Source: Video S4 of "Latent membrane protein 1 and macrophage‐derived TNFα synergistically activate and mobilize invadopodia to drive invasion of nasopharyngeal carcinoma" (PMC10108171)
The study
The authors culture Epstein-Barr virus (EBV)-associated nasopharyngeal carcinoma cells on fluorescent gelatin and use live imaging and molecular assays to test how macrophage-derived factors and a viral protein affect invadopodia, which are actin-rich protrusions that can digest matrix.

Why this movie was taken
It is a close-up, selected from Video S2, of one invadopodium in an EBV-positive NPC43 cell treated with TNFα (10 ng/ml in the matching figure). It is confocal time-lapse. Left panel, "Merge": FITC-labelled gelatin (green; dark where the gelatin has been degraded or lost) with LifeAct (red). Right panel, "LifeAct": the red channel alone, reporting filamentous actin (LifeAct-mCherry according to the methods). The labels do not point out which spot is the selected invadopodium. No clock or scale bar is printed, and the frame interval is not stated; the matching figure panel has a 1 µm scale bar.

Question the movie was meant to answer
How does a single invadopodium behave over time in a TNFα-treated cell, and what happens to the gelatin beneath it?

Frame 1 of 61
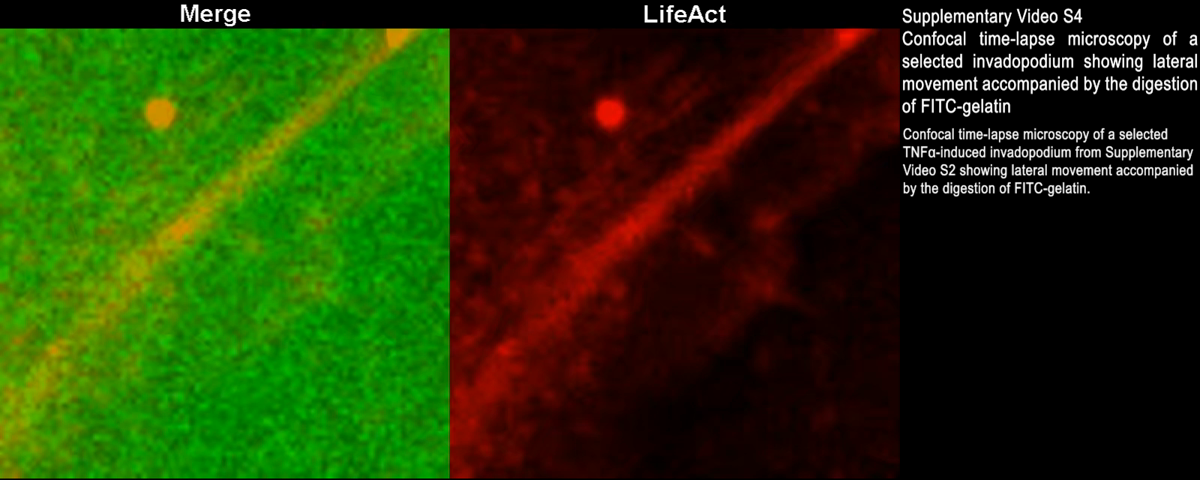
This is a small part of the gelatin-facing side of one NPC43 carcinoma cell, where actin builds both contractile cables and invasive protrusions. In breast carcinoma cells, an invadopodium starts as an actin core built by cortactin, N-WASP and Arp2/3, is stabilised by Tks5, and matures when MT1-MMP is delivered to it and cuts the matrix [PMC4806363]. TNFα, a cytokine macrophages secrete, could promote any of these steps, and this movie follows whether one such structure persists, moves and clears the gelatin it touches.

At the start, the cell holds most of its filamentous actin in a long, straight LifeAct-rich bundle; the wider companion movie (Video S2) shows that this is the cable along the cell's margin. Beyond it, weaker LifeAct ends in an irregular border with small foci and a short spike, probably thin lamella with fine protrusions. The still dimmer signal past that border belongs to an adjoining cell. On the other side of the cable sits a compact, round actin punctum, the obvious candidate invadopodium, although shape alone cannot separate it from an actin-coated vesicle or other aggregate.

The FITC-gelatin is still continuous, with no clear dark hole even beneath the punctum. So actin has assembled there without resolvable digestion: the structure may be young, newly arrived, not yet proteolytic, or not an invadopodium.

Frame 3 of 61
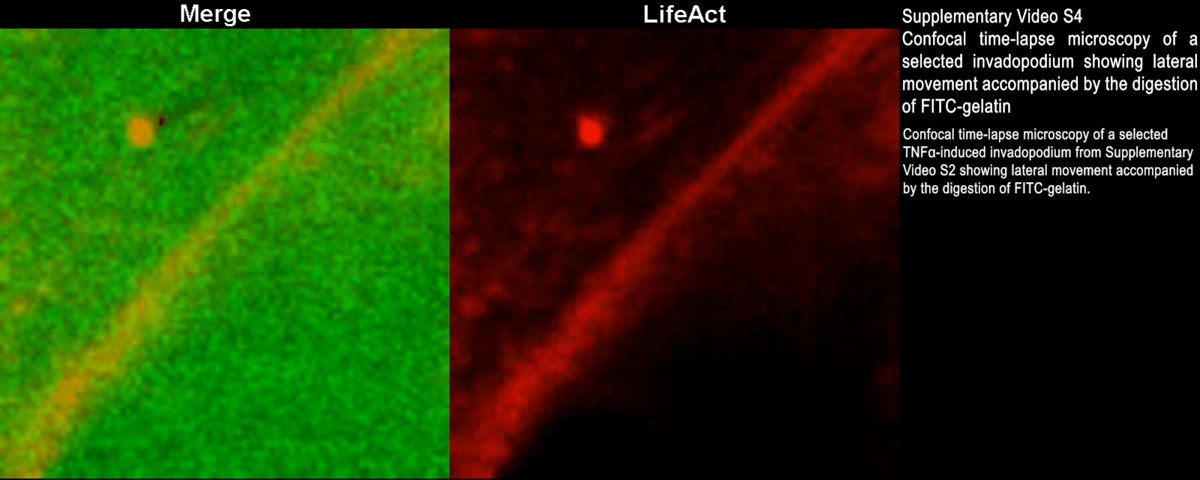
The punctum now behaves like a working invadopodium: it has probably begun cutting gelatin while shifting sideways. A tiny dark pit opens at its flank facing the cable, where LifeAct briefly overlaps the FITC loss, and the core then moves nearly one core-width, leaving the pit exposed behind it. From the pit a faint tail of weakened FITC, about a fifth dimmer than its surroundings, runs on toward the cable over ground the core has not covered in view. The simplest reading is that the core came from that side shortly before filming and that digestion lags behind it. The core therefore probably did not assemble where it was first seen. The tail also serves as a landmark, so the core's shift is real movement and not field drift. Local MT1-MMP cleavage would explain the loss, though pulling could also displace gelatin. The core stays compact, so actin assembly on its advancing side may be moving it without dismantling it.

Beyond the cable, the cell keeps a diffuse strip of lamella while its foci and spike fade. The dimmer signal past it disappears as the adjoining cell withdraws, leaving bare gelatin there.

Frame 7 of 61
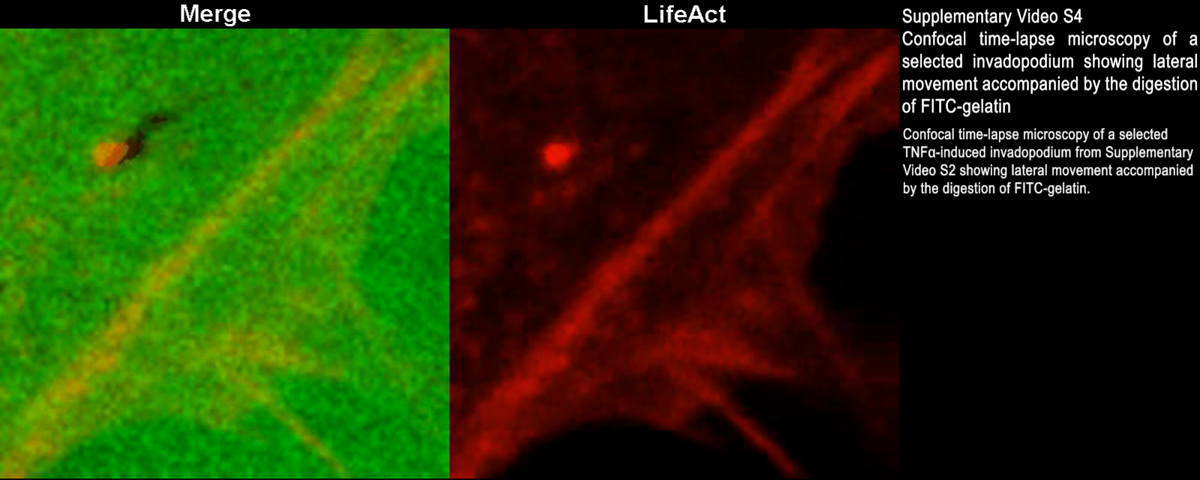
The invadopodium is now carving a groove: its actin core moves farther from the first pit, and FITC-gelatin darkens along the path behind it. The dark near end follows the core while the older part stays in place. At the far end, the groove continues past the first pit into the faint tail toward the cable. This fits local cleavage by a travelling source better than image drift. The newest stretch is faint at first, then becomes darker and broader, so proteolysis probably continues briefly after the core passes, perhaps through MT1-MMP left on the membrane or released soluble MMPs. The older tail stays faint, perhaps because less protease acted there. Pulling could still widen the groove. The core stays compact, so its actin is probably renewed as it travels.

Beyond the cable, the cell's lamella gains foci, then diffuse signal, then bundles with concave edges and tapered spikes. The wider companion movie shows the cell itself spreading past its marginal cable here, as the adjoining cell draws away. Gelatin under the lamella stays continuous, showing that filamentous actin alone does not predict digestion.

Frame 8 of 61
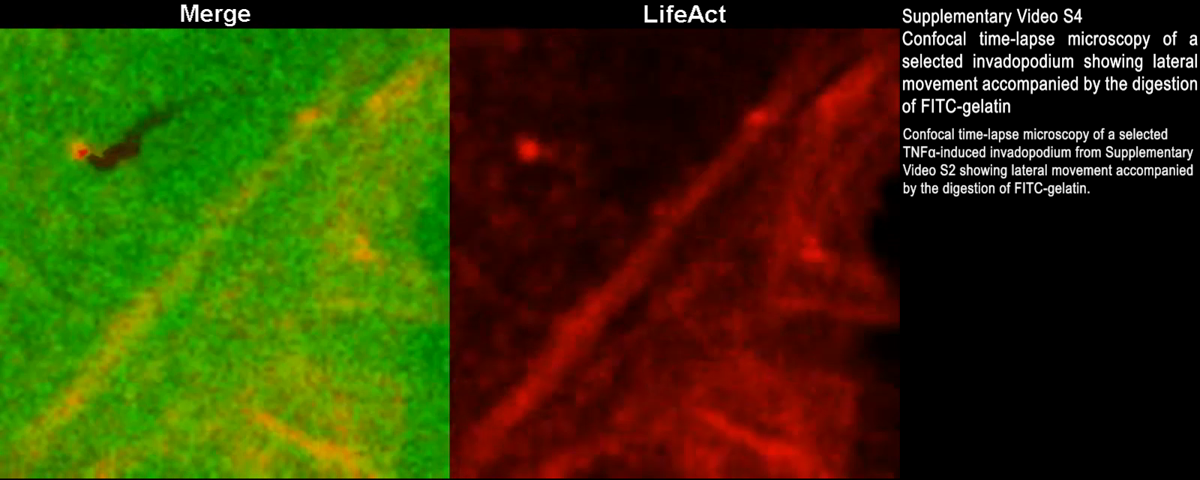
The invadopodium continues to travel away from the cable and lengthens its groove. The actin core has moved roughly one core-width, and FITC loss now fills most of the ground it just left, while the older track stays dark and its far end stays near the original pit. Gelatin loss therefore accumulates along the route. The core is smaller, and LifeAct in its centre coincides with reduced FITC, so cleavage may now be reaching beneath the core as well as behind it. The shrinkage could reflect faster disassembly at its rear than assembly ahead, or a slight focus change.

Beyond the cable, the lamella spreads into the bays between its spikes, replacing their concave edges with a broad, mottled actin sheet, probably through Arp2/3-driven branched assembly. New LifeAct foci appear in the sheet and on the cable. Gelatin beneath them remains intact, so they could be adhesion-linked actin, ruffles or very young invadopodia.

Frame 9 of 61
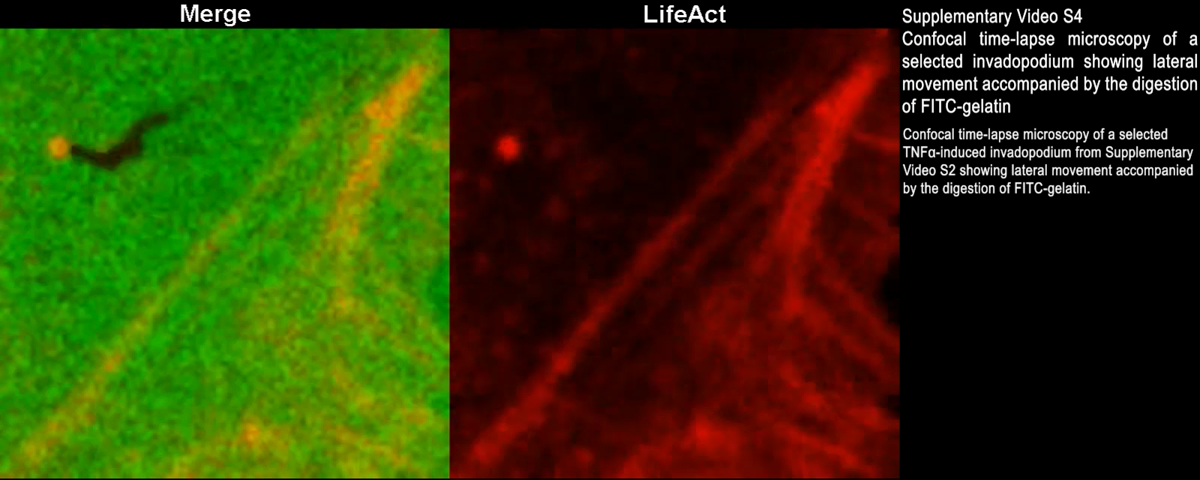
The invadopodium keeps moving away from the cable by about another core-width, and the gelatin it just left is now digested up to its rear edge. The groove bends where the core changed heading, while its older end stays in place. The dark track therefore records the path of a moving protease source, which fits local cleavage better than uniform stretching of the gelatin. The core is round and bright but stays about three quarters of its starting width, so it has become smaller without starting to disassemble; it probably holds less actin while assembly and loss stay balanced. FITC signal again overlaps the core, so clearance beneath it was at most partial and gelatin loss mostly trails actin.

Beyond the cable, the lamella's mottled sheet gives way to a thick bundle that fans into thinner fibres, with fine strands beside the cable. Myosin II tension probably bundles the filaments, although refocusing could contribute. The foci noted earlier are gone without leaving pits, so they were probably transient actin assemblies rather than maturing invadopodia.

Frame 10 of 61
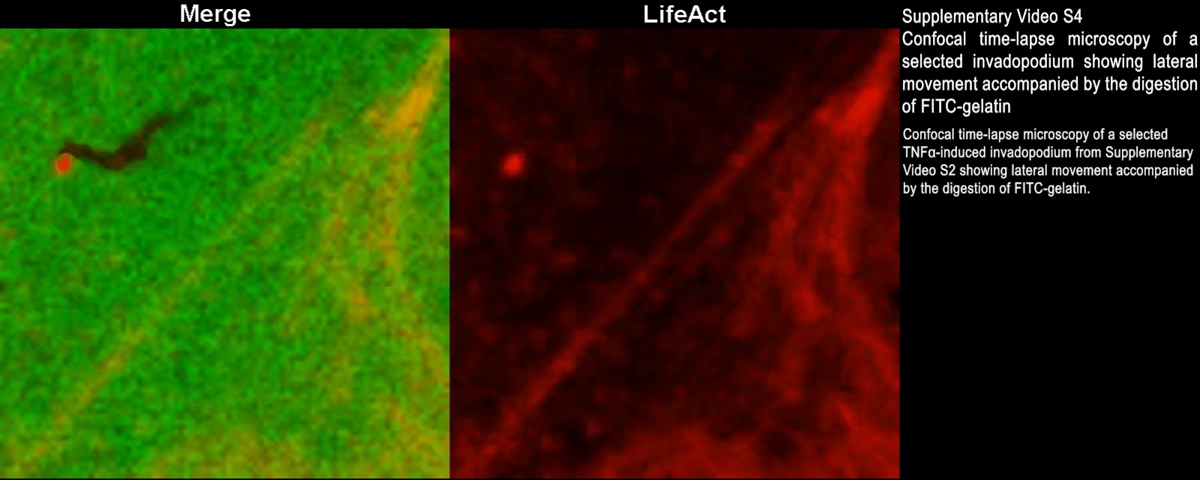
The invadopodium turns sharply. Instead of heading farther from the cable, its actin core moves a little under one core-width almost at right angles to its last step. The gelatin it occupied a moment ago is now dark, so the groove gains a hooked end while its older bends keep their shape. A small shared shift of the field cannot explain a turn relative to the groove. Actin assembly has probably become biased to another side of the core, so its heading is not fixed. FITC overlap with the core is weaker again, suggesting that digestion sometimes catches up beneath it, although brighter LifeAct or a slight focus change could contribute.

Beyond the cable, the thick bundle splits into diverging strands around actin-poor gaps, and much of the mottled LifeAct between it and the cable fades. The cell is probably redistributing tension through this network, or part of it has left focus. The gelatin there stays intact.

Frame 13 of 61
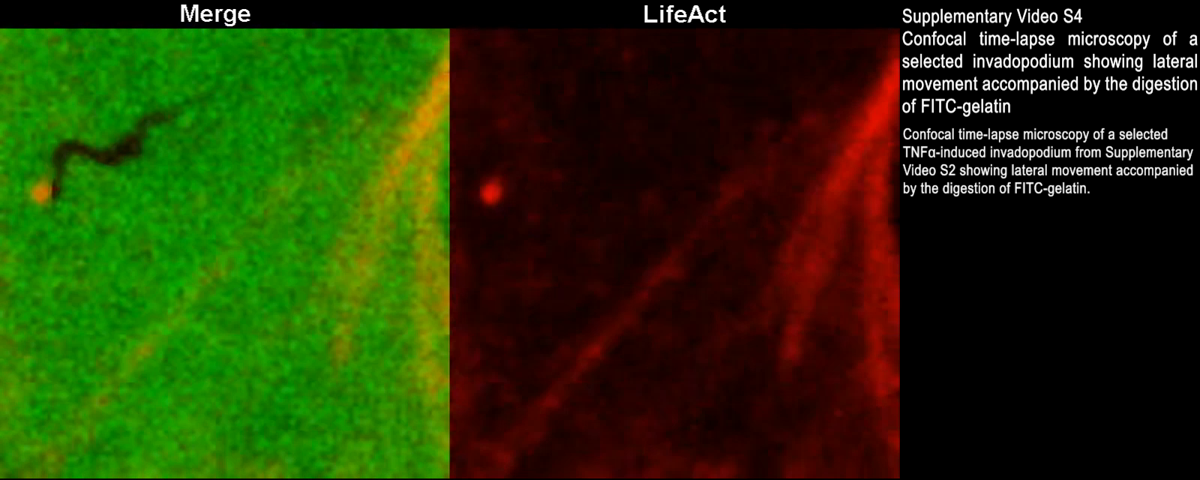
The invadopodium keeps travelling while changing course again. Its core first continues along the new heading for one to two core-widths, then turns back to moving away from the cable. The gelatin follows in sequence: the ground just behind the core is only partly cleared at first, then turns dark, and the groove now ends beside the core at its last stop. FITC signal again overlaps the core, so clearance still mostly lags behind actin, probably because bond cutting and fragment loss take time. The compact, bright core suggests that its actin turnover remains balanced. Older bends keep their shape, so the gelatin is not visibly recovering or being dragged along.

Beyond the cable, the strands consolidate into two thick, converging bundles, probably under myosin tension. The cable itself thins and fades, first at the end nearest that convergence, suggesting disassembly or loss of focus. The invadopodium's persistence through this remodelling suggests that its actin is regulated locally.

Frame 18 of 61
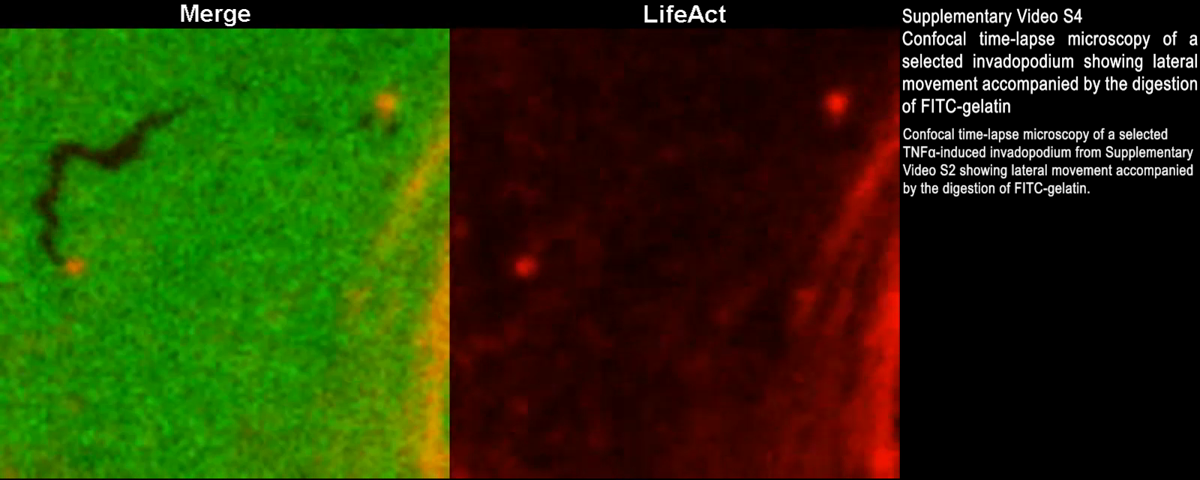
A second invadopodium probably joins the first. A small LifeAct focus appears beside the bundles, then stands clear as a bright, round core, while tiny patches of gelatin darken at its flank. It probably assembled there through local actin nucleation, although the bundles could have hidden an older core. The pits make it more convincing than the earlier foci that vanished without digestion.

The first invadopodium travels four to five core-widths, now heading back toward where the cable lay, and its groove lengthens behind it in small zigzags. Its core dims midway and brightens again as the groove grows, so digestion does not require steady actin brightness; a focus change could contribute.

The cable breaks into faint remnants and disappears, probably through disassembly or loss of tension now that the cell's margin lies farther out. The outer bundle briefly borders an actin-free area, a concave cell margin, then shifts outward as LifeAct fills that area, consistent with lamella advance. The old track stays fixed throughout, so this remodelling does not visibly drag the gelatin.

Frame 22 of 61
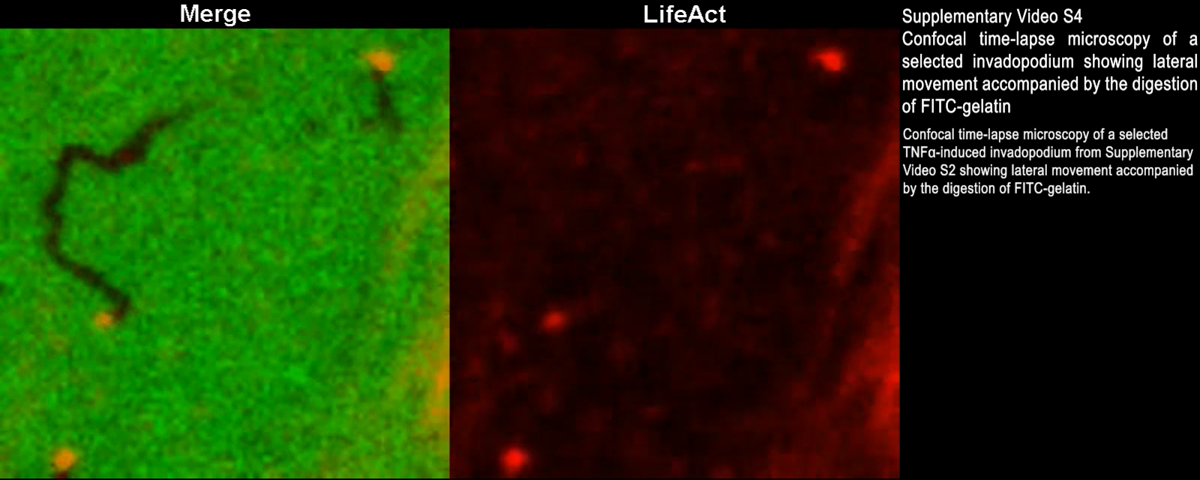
The second invadopodium is now confirmed as a moving protease source: its core travels nearly two core-widths away from its first pits, and these extend into a narrow dark track ending beneath it. The first invadopodium meanwhile heads toward the lamella, then doubles back in its last step, leaving a hooked groove end. Their different routes rule out shared drift and suggest that each core steers through local actin assembly. Midway, FITC loss reaches beneath the rear part of both cores before signal overlaps them again, so digestion can briefly keep pace with movement. The first core ends dimmer and elongated, perhaps from asymmetric turnover or motion during the scan.

A third bright core enters from outside this small field with dark gelatin at its rear, so it is probably another travelling invadopodium, not one newly formed here.

The lamella's bundles thin and lose strands, through disassembly or loss of focus, while all three cores persist. This again suggests local control of their actin.

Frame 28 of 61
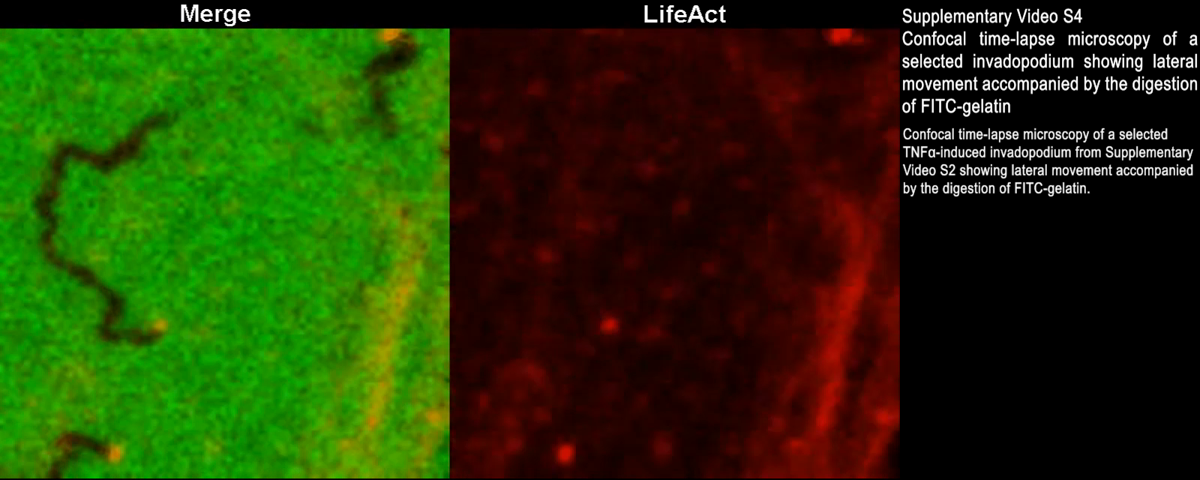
All three invadopodia keep migrating and digesting, each on its own heading. The first core turns toward the lamella; the gelatin it covered before becomes a dark corner in the groove, and a new dark stretch follows it for about two core-widths. The third core heads the same way but leaves a curved track. The second reaches the edge of this field and veers back, leaving a wider cleared patch at its turn, probably because protease acted there longer or from overlapping positions.

Midway, the first core dims and briefly looks double, then becomes compact again, though small. This suggests uneven actin turnover without collapse, or brief splitting. The third core dims around the same time, so focus could contribute. Both tracks still grow.

The lamella's bundles fade, then a thick bundle brightens closer to the invadopodia. Actin probably rebundled under tension or returned to focus, so the earlier thinning was not lasting loss. Gelatin beneath it remains intact, again separating contractile actin from digestion.

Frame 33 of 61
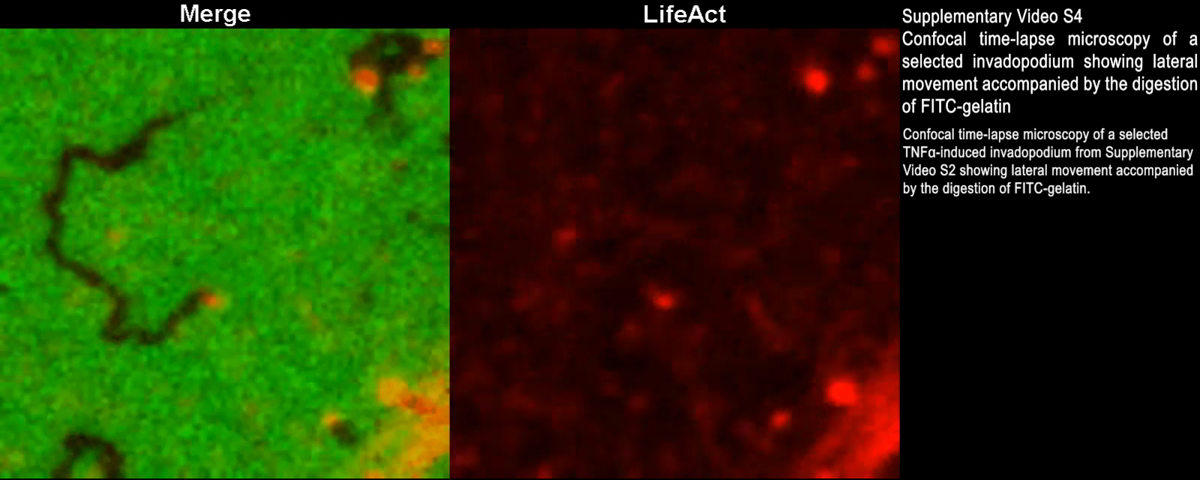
The cell probably adds a fourth invadopodium, repeating the sequence in which actin precedes visible digestion: a LifeAct focus appears beside the fading bundle over intact gelatin, then a small pit opens beneath it and the core shifts to the pit's flank. A larger, brighter core emerges from the bundle beside it. FITC persists beneath its front, but a short strip at its rear, overlain by the bundle's LifeAct, has already lost about two fifths of its FITC signal. It is therefore probably another travelling invadopodium that was digesting before it came clear of the bundle.

The first invadopodium turns obliquely and travels about three core-widths, its groove following closely. Its core brightens midway, then ends small and elongated. The third leaves the field, its track reaching the edge, so its loss from view does not mean disassembly. Near the second, a bright core moves along the cleared patch, which broadens while smaller foci appear at its rim; splitting or arriving neighbours could explain them.

The lamella's bundle fades again as dense LifeAct builds up near the new cores, probably from actin redistribution or a thicker region moving in. FITC persists beneath most of it, so actin abundance alone still does not predict digestion.

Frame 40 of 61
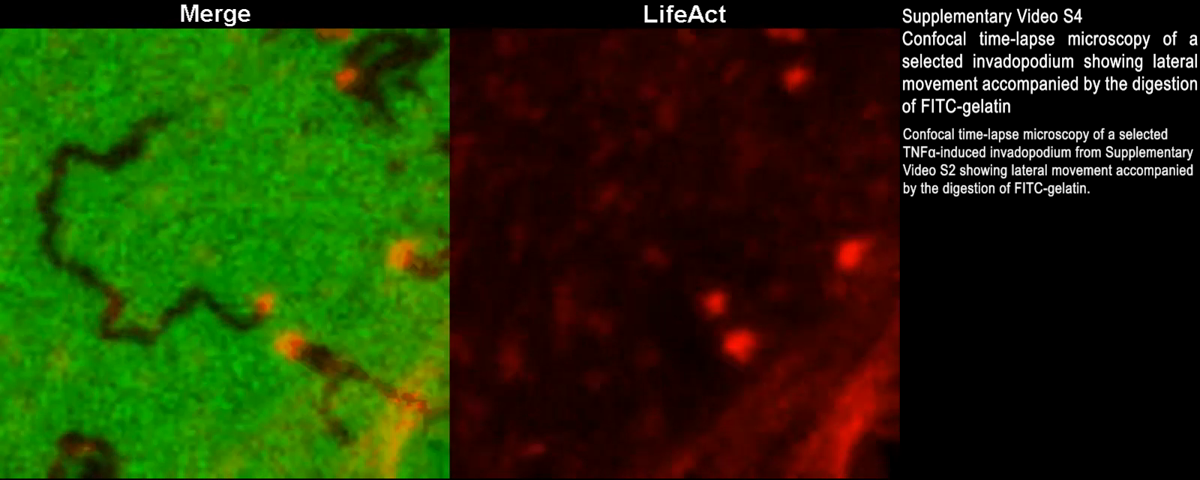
Two invadopodia probably fuse. The small fourth core moves up to its larger neighbour, the two become one elongated body, and a single round core remains with the tracks of both meeting at it. Disassembly of the small core against the larger one is possible but would need a coincidence. The merged core then leaves the bundle farther behind, trailing a continuous dark track, so joining does not stop its actin renewal or digestion.

The first invadopodium zigzags toward this neighbour, its groove still following, and the gap between them shrinks to about one core-width. They may be drawn together through shared actin or membrane, or their paths may simply cross. Another core enters from outside the field with cleared gelatin behind it. By contrast, a diffuse LifeAct patch appears and vanishes without a pit, so it was probably transient actin.

A weak focus returns to the third core's old track, showing that actin can occupy cleared ground. The lamella's bundle sharpens, then spreads into fibres, while the travelling cores persist.

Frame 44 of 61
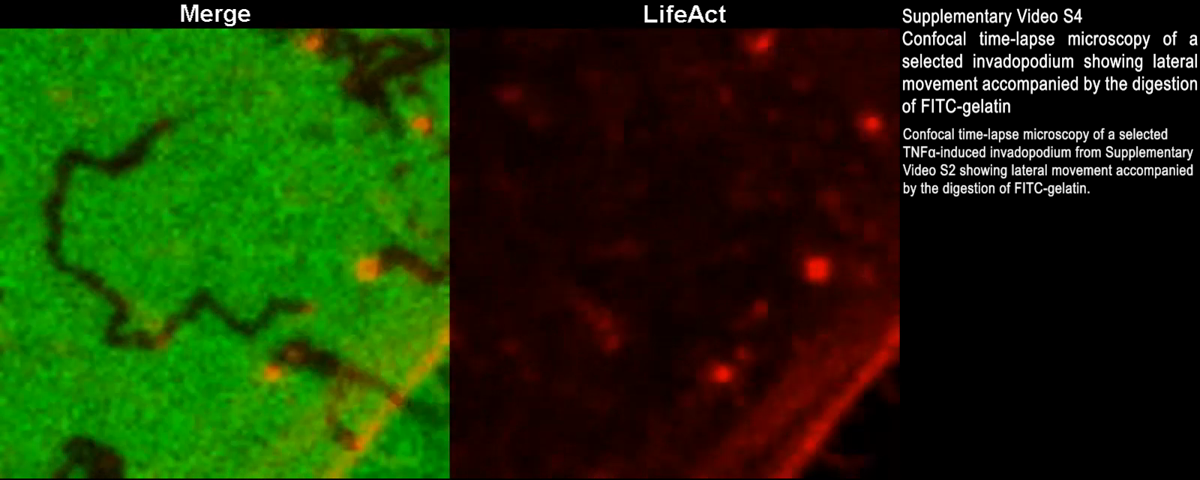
The first invadopodium's actin core loosens while it keeps digesting. It stays compact as it draws level with its larger neighbour, then its LifeAct abruptly spreads into a diffuse arc and leaves only a small, faint focus. The groove nevertheless lengthens by about two core-widths to that focus, turning toward the lamella. Depolymerisation outpacing Arp2/3-driven assembly would explain the dimming, but its earlier dimming reversed, so this may be either disassembly or a temporary lapse. Focus loss alone is unlikely, because nearby cores stay bright.

The two cores do not fuse: the larger one sheds a short actin tail, then shrinks and moves away over gelatin that still holds FITC, leaving a weak focus at its track's end. Their approach was therefore temporary. The core that entered from outside the field keeps travelling, its track extending behind it.

The lamella's broad bundle sharpens into a taut cable bordering an actin-free area, probably a retracting, contractile margin. A stretch of dark track remains beyond it, suggesting that cleared gelatin outlasts the cell's cover.

